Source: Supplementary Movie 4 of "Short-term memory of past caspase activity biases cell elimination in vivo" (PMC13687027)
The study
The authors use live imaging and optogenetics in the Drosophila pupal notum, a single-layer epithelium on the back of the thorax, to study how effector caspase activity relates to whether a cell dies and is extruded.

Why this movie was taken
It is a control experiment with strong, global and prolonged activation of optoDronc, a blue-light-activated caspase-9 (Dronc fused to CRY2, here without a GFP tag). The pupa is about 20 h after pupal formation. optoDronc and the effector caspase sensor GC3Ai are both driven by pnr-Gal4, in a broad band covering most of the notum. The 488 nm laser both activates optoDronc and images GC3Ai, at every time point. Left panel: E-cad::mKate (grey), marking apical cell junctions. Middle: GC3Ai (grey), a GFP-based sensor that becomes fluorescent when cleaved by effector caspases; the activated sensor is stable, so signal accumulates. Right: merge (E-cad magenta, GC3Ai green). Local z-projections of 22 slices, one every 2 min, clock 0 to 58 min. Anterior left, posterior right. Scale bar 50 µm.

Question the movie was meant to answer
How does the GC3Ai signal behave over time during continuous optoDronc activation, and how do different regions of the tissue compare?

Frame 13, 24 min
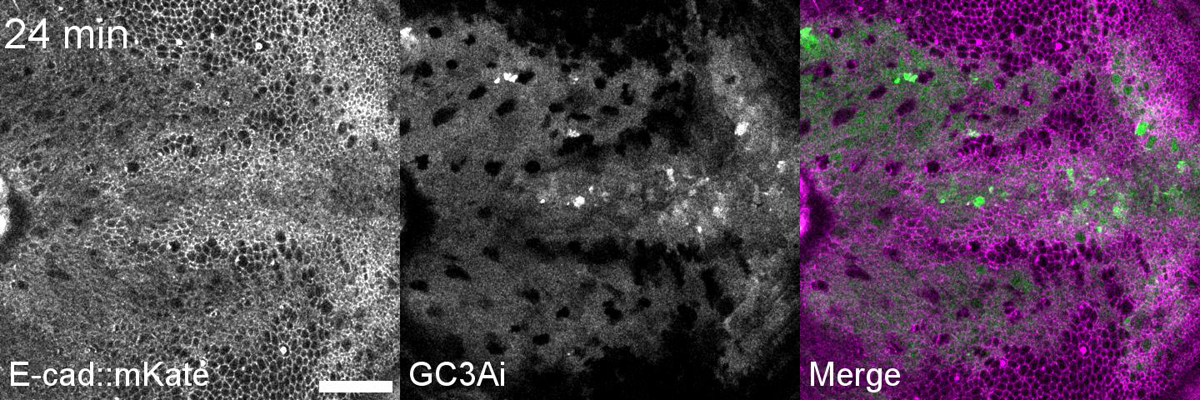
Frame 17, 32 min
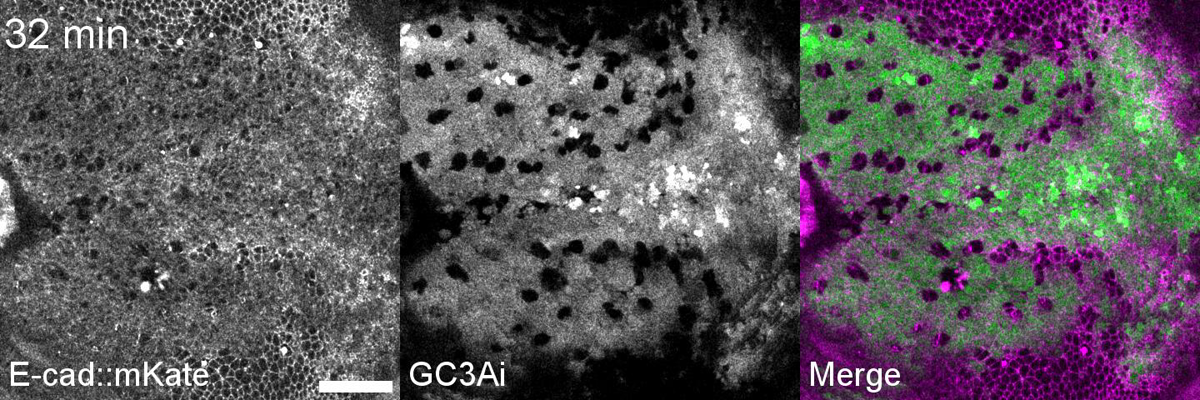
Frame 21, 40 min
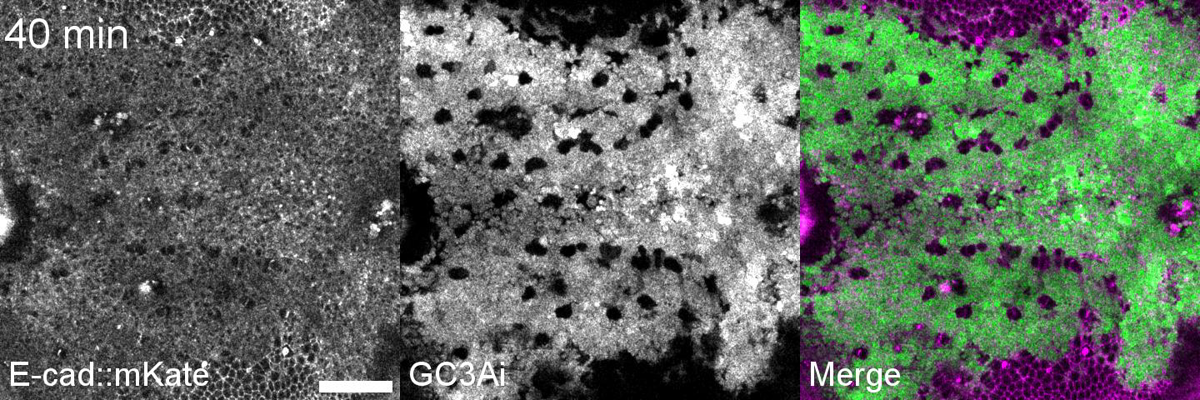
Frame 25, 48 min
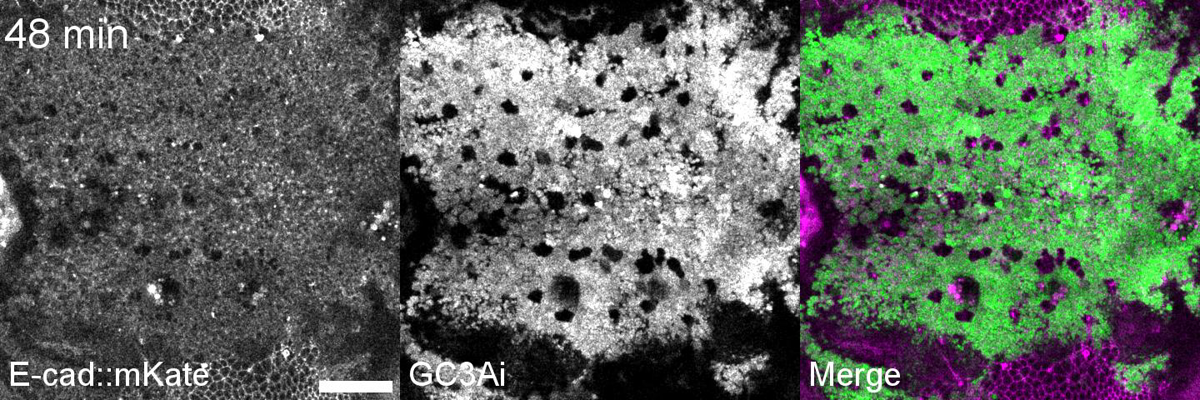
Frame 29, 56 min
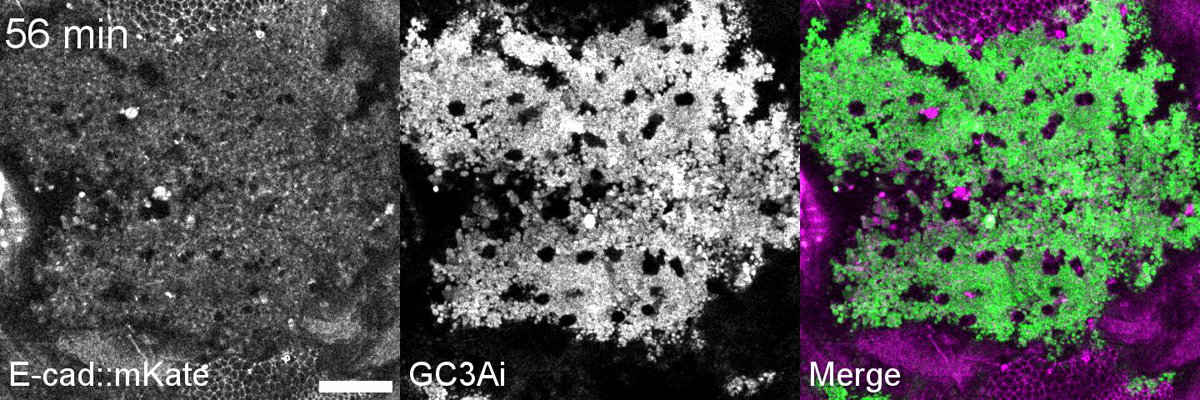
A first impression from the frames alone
Row-forming cells stay negative for effector caspase reporter while all their neighbours become strongly positive. From about 18 min, discrete rounded profiles stay GC3Ai-negative, and many persist to 58 min inside tissue that is almost uniformly positive. The notes estimate that about half of those tracked from 30 min last to the end. Their spacing, paired profiles and bright E-cad spots fit sensory-organ lineages. If they express optoDronc and sensor, a fate-specific block downstream of Dronc clustering (for example high Diap1 or low Drice) would be notable. Weak pnr-Gal4 expression or a cell body at another depth could give the same picture. Some do fill late, so at least part of the difference may be delay rather than resistance.

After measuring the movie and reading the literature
Dark spots: probably weak driver, not resistance
When a light-driven death switch is turned on across one fly's back, 42 small, regularly spaced spots stay dark for the death-enzyme sensor; other movies show that bristle sites often carry little sensor or switch, so the dark spots are not evidence that these cells resist death.

What cannot be said comes first. Nobody measured optoDronc, driver output or bristle identity in the dark cells of this pupa, so the cause is inferred.

What is seen: when the pnr domain is driven into caspase activation, nearly all of the epidermis lights up with GC3Ai, but at 30 min 42 compact holes remain, in rows beside the midline, about 20 um apart. Inside, signal is about a tenth of that in positive tissue. Of the 42, 24 can be followed to 48 min or later and 16 to 54 min or later, against 2% for offset positions at 54 min. The first reader's 'about half persist' is fair. The rest close or are lost as the tissue breaks up.

My first draft said these cells also keep their junctions. A further test went against it. E-cad contrast is higher at the holes, but because their cores are darker (33 of 37 at 30 min); the junction peak exceeds the surroundings in only 13 of 37, and in 12 of 42 at 54 min. Whether the cells are spared is therefore unproven. Irregular clusters of large negative cells do show outlines by eye.

Why are they dark? In Movie 1, with sensor but no optoDronc, 82% of 57 bright E-cad spots, the bristle sites, lie at GC3Ai dips, against 20% of offset positions. In Movie 18 the switch itself is visible, and at 4 of 4 macrochaetae optoDronc::GFP falls to 0.01-0.18 of the local level. A cell with little switch or little sensor will look negative. I put low driver output at about 65%. Against it: Movie 1 dips are only half-deep and confounded by cell depth; the four macrochaetae were picked by eye near the domain edge; smaller bristles were not tested; and baseline dimness before activation is inconclusive. An optical cause (15%), a real block downstream of Dronc (10%) and delay (10%) remain. Diap1 images do not decide.

The source paper shows the holes in Fig. S3F and reviewer Fig. R2A but describes a global, homogeneous increase and plots four regional boxes. Methods remove SOPs from another analysis by size. The holes are not discussed in passages read. Searches found no report of this driver gap or of bristle-lineage resistance; Koto et al. 2009 could not be read. What remains is a caution: a pnr-driven caspase-insensitive red protein is needed before the dark cells mean anything about fate.

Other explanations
1. Optical/projection (cell body or cytoplasm at another depth, rounded shape): about 15% as main cause. For: E-cad core also dark in 33/37 holes at frame 16; half-level dips in Movie 1. Against: cores were not darker at frame 1 (18/37); near-zero GFP at 4/4 macrochaetae. 2. Real block downstream of Dronc (high Diap1, low Drice): about 10%. For: near-zero signal where Movie 1 sensor is only halved. Against: switch itself nearly absent at macrochaetae. Diap1::mScarlet in Movie 16 has 58 dark and 69 bright spots at frame 1, identities unknown, so undecided. 3. Delay: about 10% as main cause; up to 26/42 holes close or are lost before frame 28, and neighbours may move in. 4. Segmentation, saturation, drift or splice artefact: excluded as cause of holes.

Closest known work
Nearest opened: PMC13687027 (source): same pupa, holes displayed but not counted or explained. Left as new: only the count, the persistence and the caution about driver gaps. PMC9233712 (opened by keyword): same lab, optoDronc and pnr-Gal4; no sensory-organ exception in passages read. PMC6739336 (opened by keyword): Diap1 or p35 overexpression gives extra macrochaetae; larval SOP specification, no optogenetics, no resistance. PMC3997007 (opened by keyword): nothing relevant returned. Koto, Kuranaga and Miura 2009 (Diap1 in sensory-organ development): cited in the review file, not found, not read. No paper found on pnr-Gal4 gaps in bristle lineages or bristle-lineage resistance; searches cover titles and abstracts only.

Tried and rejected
Junction retention as independent proof of sparing: withdrawn after a check (junction peak above surroundings in 13/37, 16/48, 12/42; contrast comes from a dark core). Loose tracking and fixed-core persistence: too weak against random positions. Pre-activation dimness: inconclusive. Movie 16: Diap1-dark spots do not match low mIFP (1.01 v 1.01, p=0.82); membrane marker, cannot test driver level at bristles. Automatic GFP hole count in Movie 18 (129): not used, includes background texture.

